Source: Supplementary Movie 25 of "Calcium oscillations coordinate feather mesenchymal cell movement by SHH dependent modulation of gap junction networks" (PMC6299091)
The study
The authors culture pieces of embryonic chicken dorsal skin, in which feather buds elongate, and study ion channels, gap junctions, calcium and cell movement in the bud mesenchyme.

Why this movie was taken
It belongs to a group of long calcium recordings (Movies 22-27) of buds treated with blockers of voltage-gated calcium channels or gap junctions. By file order this one is probably the gap junction blocker carbenoxolone (150 µM), but the frames do not name the drug; nifedipine or PMA is possible. Skin is from stage H&H 34 embryos, infected with a virus expressing GCaMP6s (green, brighter when calcium rises) and mCherry (red, marks infected cells). Left: apparently a 3D rendering of one bud in a box. Right: pseudocolour view, apparently of the GCaMP6s/mCherry ratio, blue being low; no colour key is shown. Anterior and posterior are not labelled. Clock in h:min:s, 00:00:00 to 09:12:01; z-stacks in skin explants were taken every 6 min. Scale bars 50 µm.

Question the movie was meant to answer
What does calcium do in the cells of a treated bud over several hours, where, and when?

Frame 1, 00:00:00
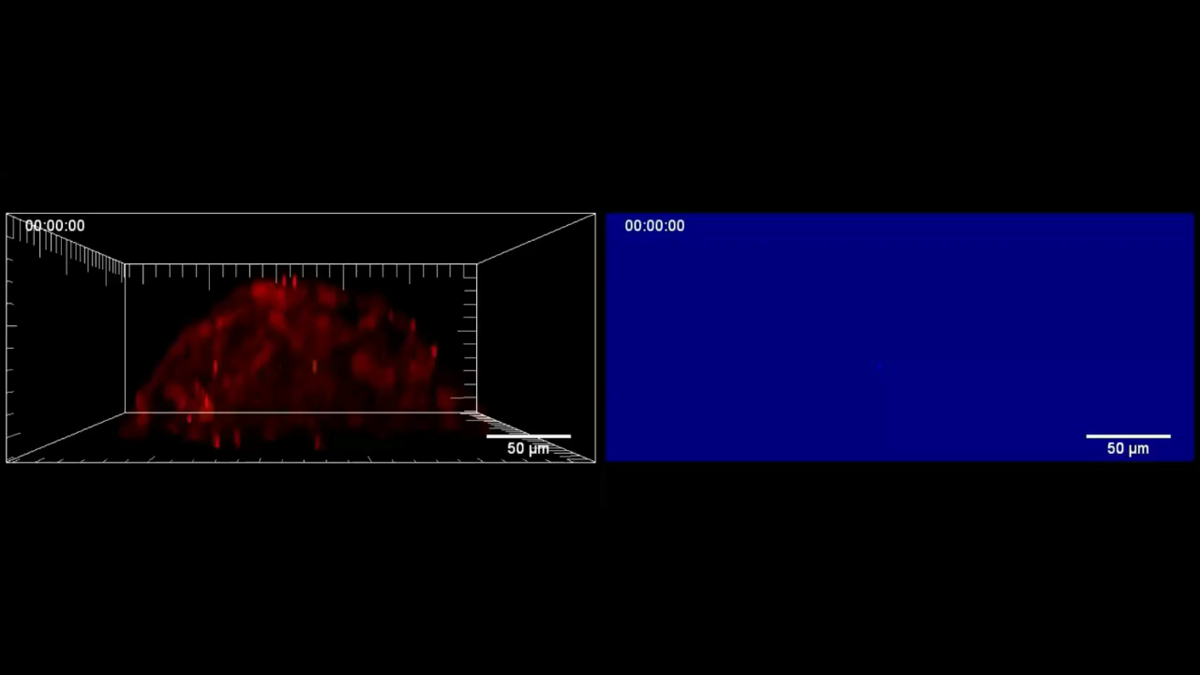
This is an embryonic chick feather bud, a dome of skin roughly 200 µm across in which an epithelial sheet covers a core of dermal mesenchyme. As the bud elongates, mesenchymal cells move and rearrange collectively. Calcium can enter these cells through voltage-gated and store-operated channels, and gap junctions can pass ions and small messengers between neighbours. Coupled cells could therefore raise calcium together rather than one at a time, and calcium in turn can act on actomyosin and adhesion to influence movement. The recording asks what remains of this activity when one route is blocked, probably gap junctions if the drug is carbenoxolone, though the frames do not identify it.

At the start the bud is calcium-quiet. mCherry marks infected cells throughout the dome in an uneven mosaic, so reporter-bearing cells are present, yet GCaMP6s is almost undetectable. The ratio is uniformly low apart from one speck near the middle, only a few micrometres wide. One small marked body also carries a trace of GCaMP6s, but it lies about 20 µm from the speck and does not raise the ratio, so the two are not the same event. The speck is too small to call a cell and could be debris, a thin process or noise where mCherry is weak. One time point cannot tell true silence from the trough between calcium rises, and sampling every 6 to 8 minutes will miss brief transients. Whether the drug is already acting is also unknown.

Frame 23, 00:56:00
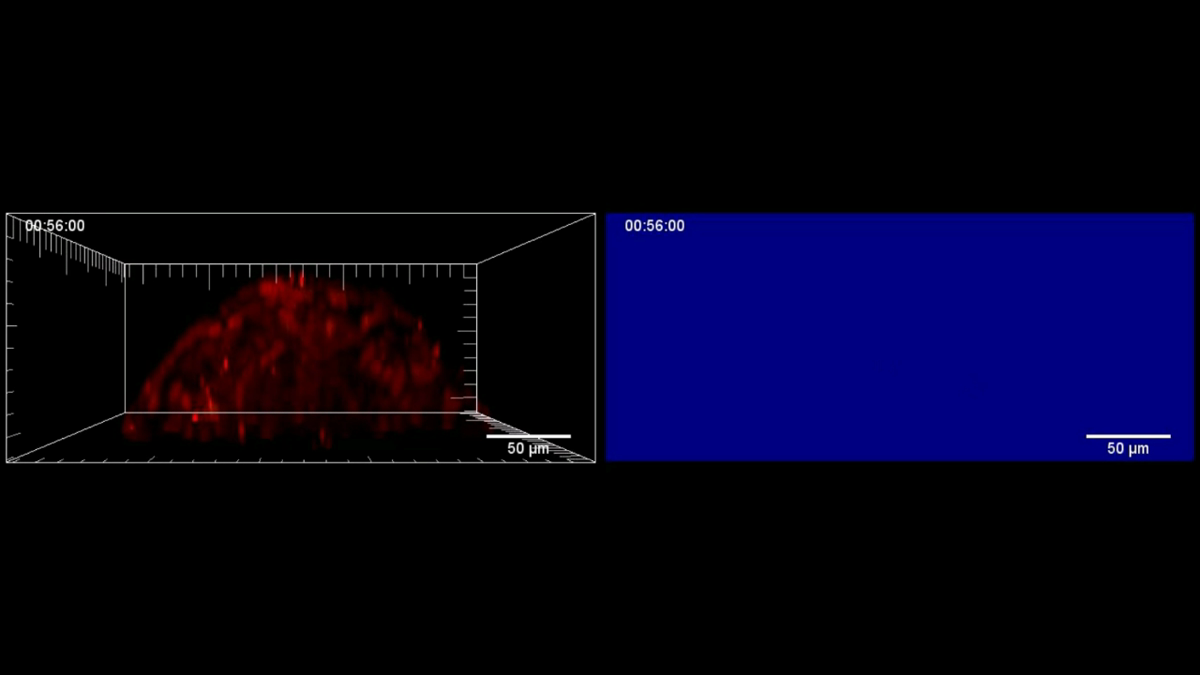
The bud stays almost calcium-quiet through its first hour, but not perfectly silent. Two tiny ratio specks about 7 µm apart show near the middle at 8 minutes, single faint ones appear lower in the interior at 24 and 32 minutes, and none persists or recruits neighbours. The central marked body loses its trace of GCaMP6s by 16 minutes. The largest GCaMP6s change is in a bright mCherry-marked cell near the base of one flank: its signal roughly triples by 48 minutes, then halves by 56 minutes, while its mCherry hardly changes. That is probably a small calcium rise in one cell. The ratio display never registers it, so a uniformly low ratio can hide weak activity. A couple of cells in the upper bud may also gain a trace late on.

The tissue remains intact: mCherry-marked cells keep their arrangement while many shift together by about 5 to 8 µm, which suggests explant drift, and the dome does not visibly elongate. The lack of spread is compatible with blocked cell-to-cell coupling, but so few cells are active that coupling is hardly tested, and a naturally quiet period is equally possible. The displayed times fall at multiples of 8 minutes, so sampling may differ from the stated 6.

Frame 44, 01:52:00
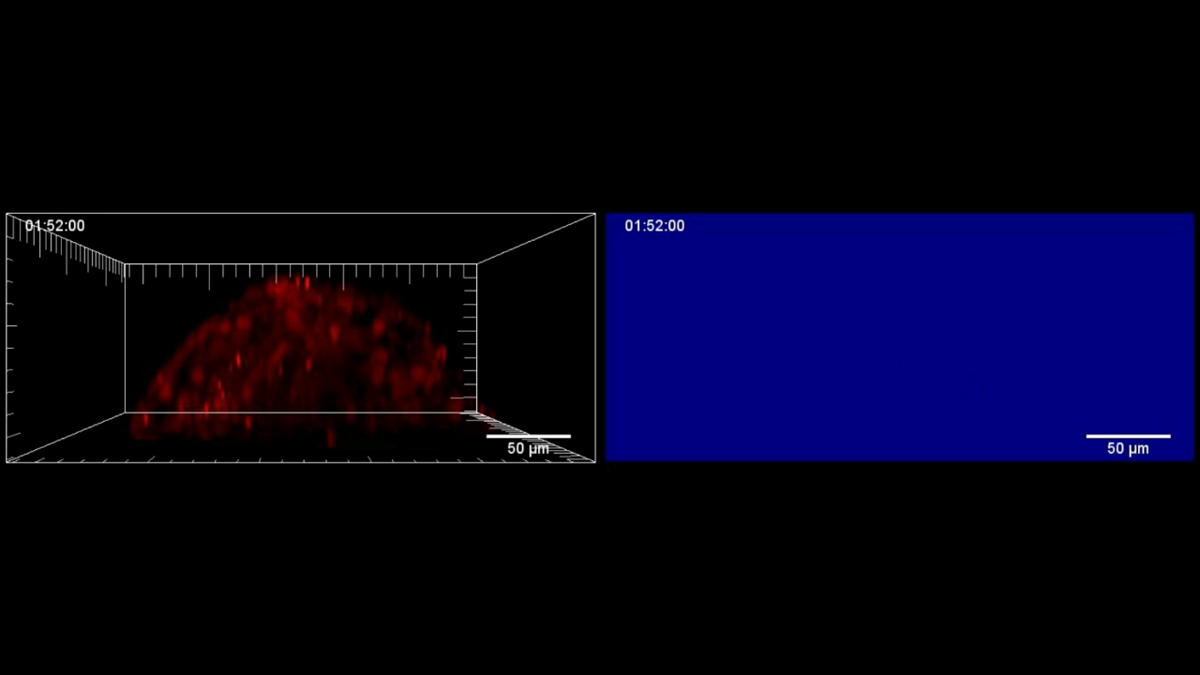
The bud remains calcium-quiet through nearly two hours, with the GCaMP6s/mCherry ratio uniformly low at every displayed time, so no cell shows a clear calcium rise and none recruits its neighbours. A cell near the base of one flank carries a trace of GCaMP6s that fades by the end, but the ratio never registers it; it could be a slight calcium decline, bleaching or movement out of view.

The mesenchyme is nevertheless not frozen. Beside that cell, mCherry-marked material stretches upward at about 80 to 90 minutes and then resolves into a rounded body roughly a cell's width further in. This is probably one cell changing shape and moving, though a division or two overlapping cells would look alike. Most other marked cells shift slightly together, which suggests explant drift rather than directed migration, and the dome does not visibly elongate. Local movement therefore continues without a detectable calcium rise, but coupling remains untested.

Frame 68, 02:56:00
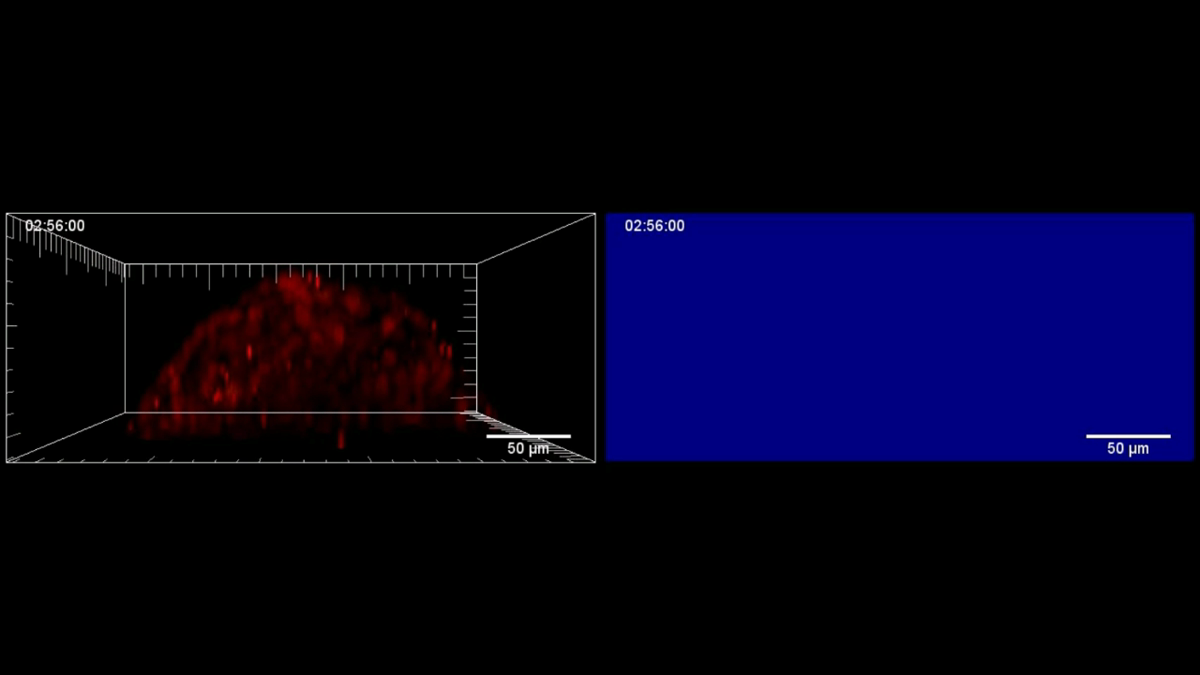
The bud remains calcium-quiet to nearly three hours. The GCaMP6s/mCherry ratio stays uniformly low, and no cell passes a rise to its neighbours. Beneath that floor a few cells carry traces of GCaMP6s. Two marked cells in the upper bud, on the side away from the cluster near the flank base, are the clearest, strongest between about 2 h 16 min and 2 h 40 min and faded by 2 h 48 min. The flank-base cluster regains a weaker trace from about 2 h 24 min and loses most of it by the end. These could be slight, separate calcium increases; as each stays in its own cell for tens of minutes, nothing suggests spread.

The marked cells keep much the same arrangement while shifting together by several micrometres, less on the flank opposite the cluster. Because cells on the near flank and in the interior move alike, this is better explained by explant drift or tissue settling than by directed mesenchymal migration. Near the flank base, marked cells do change shape and arrangement locally, and by the end they surround a small dark gap, which may simply hold uninfected cells. The dome does not visibly elongate. Low calcium persists, but its cause, drug or natural quiescence, is still unresolved.

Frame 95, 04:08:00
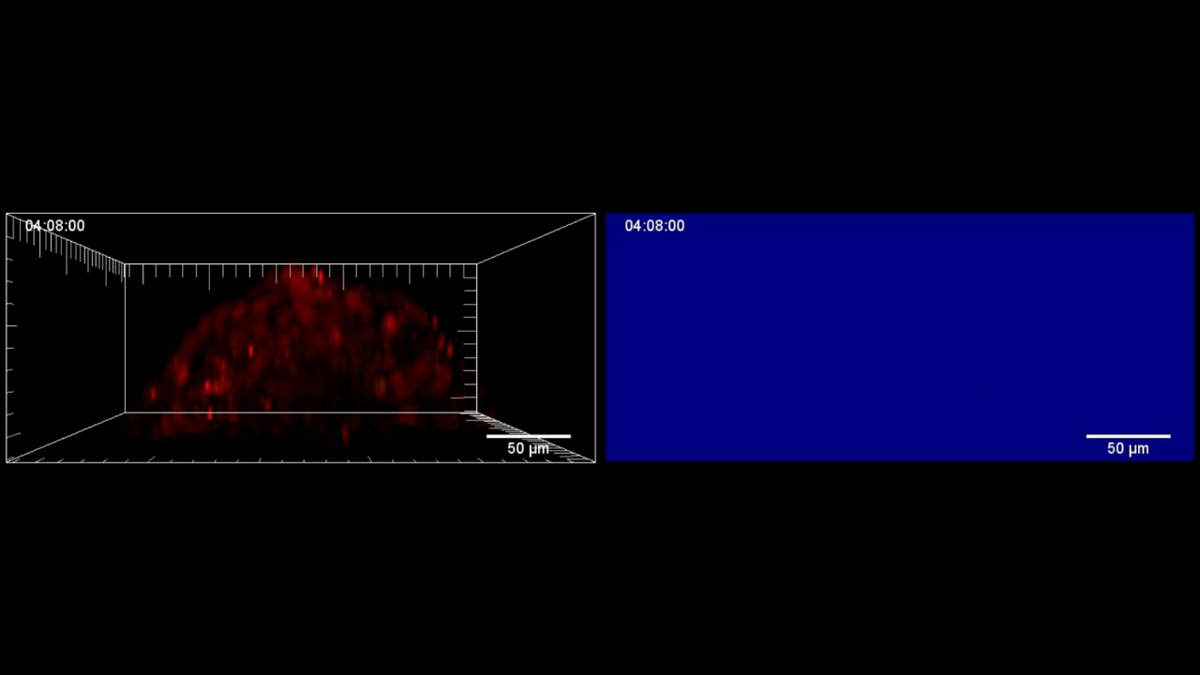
One cell in the lower interior begins to flicker. On the flank side opposite the rearranging cluster, an mCherry-marked cell gains GCaMP6s at about 3 h 28-36 min, loses it by 3 h 44 min, gains it again to a stronger peak at 4 h, then drops by about half at 4 h 08 min. Its mCherry stays nearly constant, so these are probably small calcium rises rather than movement through depth, though they are too weak for the ratio, which stays uniformly low. The trace of GCaMP6s near the opposite flank base also persists until about 4 h and then fades. Neither cell visibly recruits neighbours.

In that flank-base cluster, one bright marked cell shifts about 8 µm outward and upward. Much of the surrounding flank tissue rises too, by roughly 4 to 6 µm, so the outward part is the better evidence of local cell movement or deformation; a bright cell further inside barely moves. A strand above breaks into separate bodies and the cluster becomes more compact, while another marked body brightens beneath it, either arriving or coming into view.

The dome still does not visibly elongate. Small-scale rearrangement continues with calcium low in nearly all cells, and these movements show no coordinated direction across the bud.

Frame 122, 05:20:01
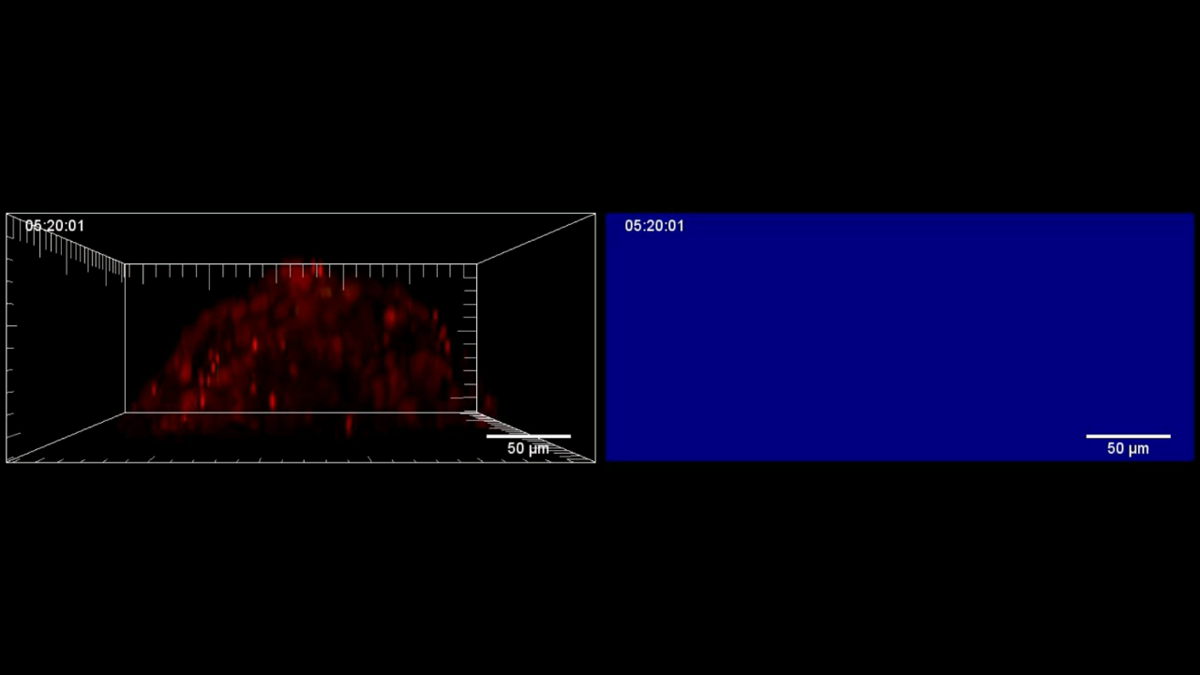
The cell that had been flickering in the lower interior now gives the first clear calcium rise. Its GCaMP6s grows at 4 h 16 min, peaks at 4 h 24 min at about twice that level with a strong ratio across the whole cell, falls by two thirds at 4 h 32 min and is gone by 4 h 40 min. Its mCherry barely changes, so this is calcium and not a cell moving into view. Growing rises about 24 minutes apart, near 3 h 36 min, 4 h and 4 h 24 min, hint at a slow oscillation in this one cell, though three events are few.

A second, weaker cell about 25 µm deeper is already faintly raised at 4 h 24 min, peaks at 4 h 32 min as the first declines, and fades by 5 h 04 min. The two overlap in time, so they are separate cells. Passage of a signal from one to the other is possible, as is independent firing, but no wider recruitment follows. The reporter can therefore register large rises here, making the quiet elsewhere more credible.

In the mobile cluster on the opposite flank, the strand resolves into a chain of bright bodies only a few micrometres wide, possibly cell processes or fragments of a dying cell, with no clear ratio rise.

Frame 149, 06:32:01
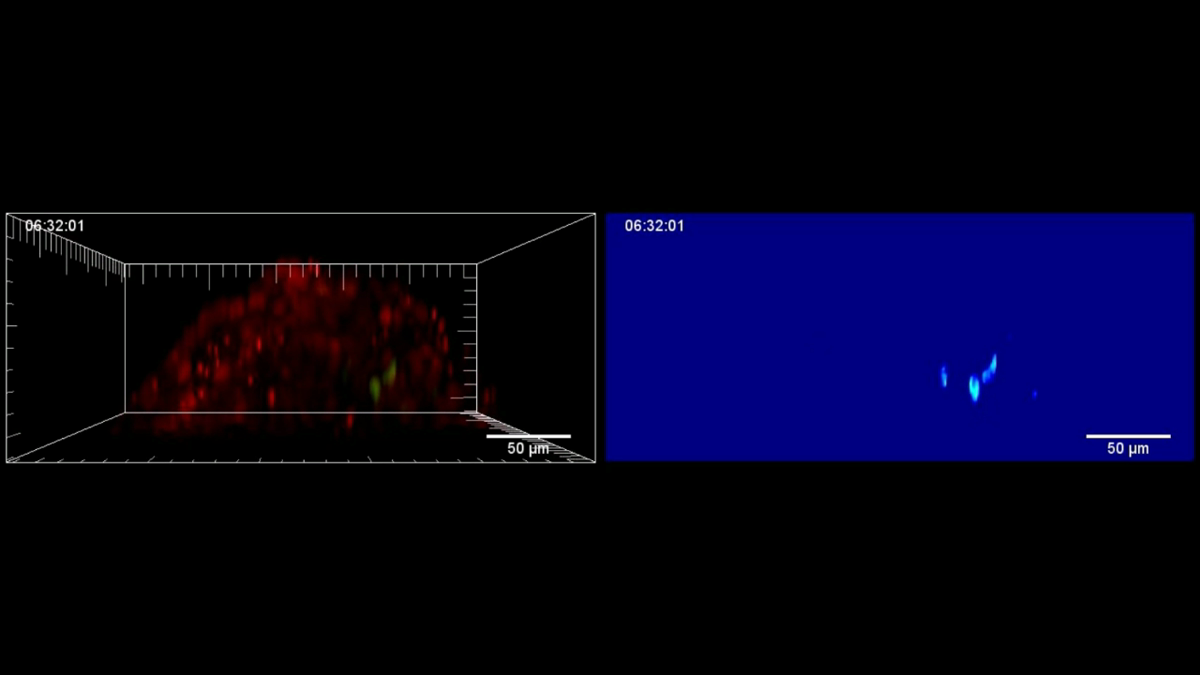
The cell that peaked at 4 h 24 min raises calcium again, and this time holds it. The region is silent at 5 h 28 min. By 5 h 44 min the same cell is active, nearly doubles its GCaMP6s by 6 h and stays near that level to 6 h 32 min. It looks about 20 µm tall, but blur along the depth axis probably lengthens it. A neighbour about 15 µm away lights up at 6 h, reaches the highest ratio so far at 6 h 08 min and then dims by about a third. A faint spot further out appears from 6 h 16 min, and by 6 h 32 min a third cell is active on the other side.

A separate event occurs at 6 h on the opposite flank, about 100 µm away: a small body beside the chain of marked fragments, itself poor in mCherry, flashes and is dark 8 minutes later. It coincides with the rise of the lower-interior pair, but the cells between stay dark, so a shared cue or chance fits better than a spreading wave.

Calcium waves in the cochlea cross about 1 to 7 µm per second [PMC6312409], so recruitment over tens of minutes looks more like separate activation than a junctional wave, although fast spread could be missed between samples. The long rise may be sustained elevation, repeated spikes or cell damage. Most marked cells stay quiet, and the dome does not visibly elongate.

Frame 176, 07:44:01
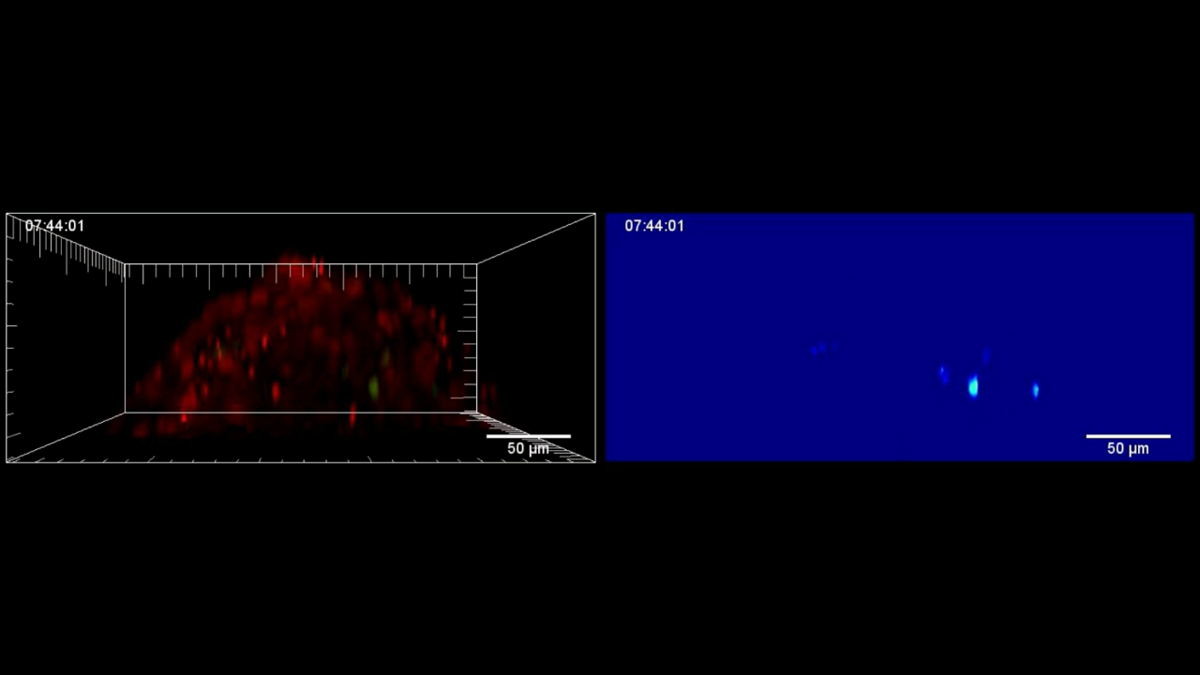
Calcium activity spreads to more sites in the bud, but each cell keeps its own schedule. The central cell of the lower-interior group stays high at every displayed time, as it has since 5 h 44 min, so its rise has now lasted two hours. Its neighbour, which had peaked at 6 h 08 min, goes dark by 6 h 56 min, with a trace just above that place at 7 h 44 min. The cell on the other side keeps a weak, fairly steady GCaMP6s signal under a fluctuating ratio. The faint outlying spot, about 35 µm from the central cell, becomes a persistent signal from 6 h 48 min. Two weaker points flare below the group around 7 h 04 min and fade.

About 100 µm away, beside the chain of marked bodies on the opposite flank, the site that flashed at 6 h becomes active again. A faint point returns close by at 6 h 48 min, the main signal is clear from 7 h 04 to 7 h 20 min, and its ratio then weakens. The cells between stay dark, so independent activation fits better than a spreading wave. In the cochlea, gap-junction blockers likewise confine calcium fluctuations to individual cells [PMC6312409], but this bud's pattern is not proof of poor coupling. The central cell's plateau could be sustained entry, failed calcium clearance, injury or undersampled spiking. The dome still does not visibly elongate.

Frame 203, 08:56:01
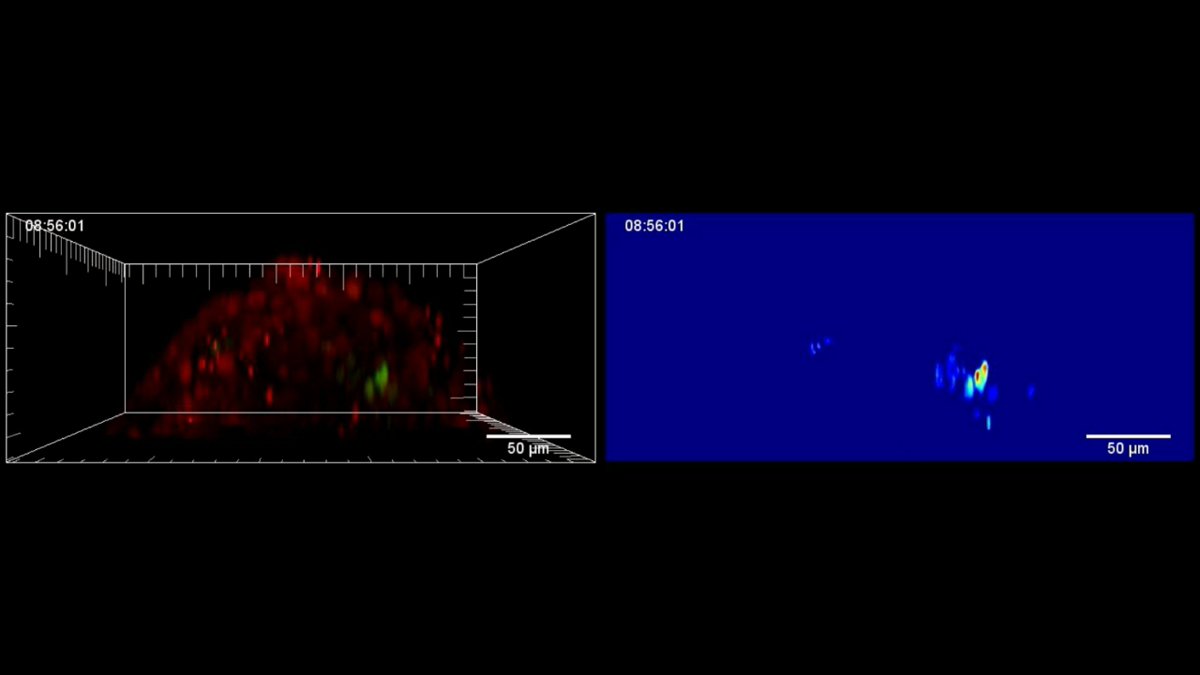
A patch of mesenchyme in the lower interior activates within two successive time points, the strongest calcium event so far. First, at 7 h 52 min, an elongated cell about 25 µm above the persistent central cell flares with a small neighbour; both are essentially dark by 8 h. A brief point also appears at the bud's base at 8 h. The patch then stays nearly quiet around the central cell until 8 h 40 min. At 8 h 48 min a cell touching the central one surges, with only weak points around it. By 8 h 56 min that cell reaches the highest ratio of the recording, and several weaker cells are raised within roughly 30-45 µm. The surging cell lies close to where the neighbour active at 6 h 08 min would now be, so it may be the same cell firing again.

This revises my reading that each cell keeps its own schedule: it holds until 8 h 40 min, but this burst looks locally coordinated, with the strong cell leading and weaker ones following. Residual coupling, a diffusible signal such as ATP, or shared stress or injury could cause it; 8-minute steps cannot show the path of spread. The central cell itself barely changes, the outlying cell has weakened, and the points about 100 µm away show no matching surge. So the response stays local, and the dome does not visibly elongate.

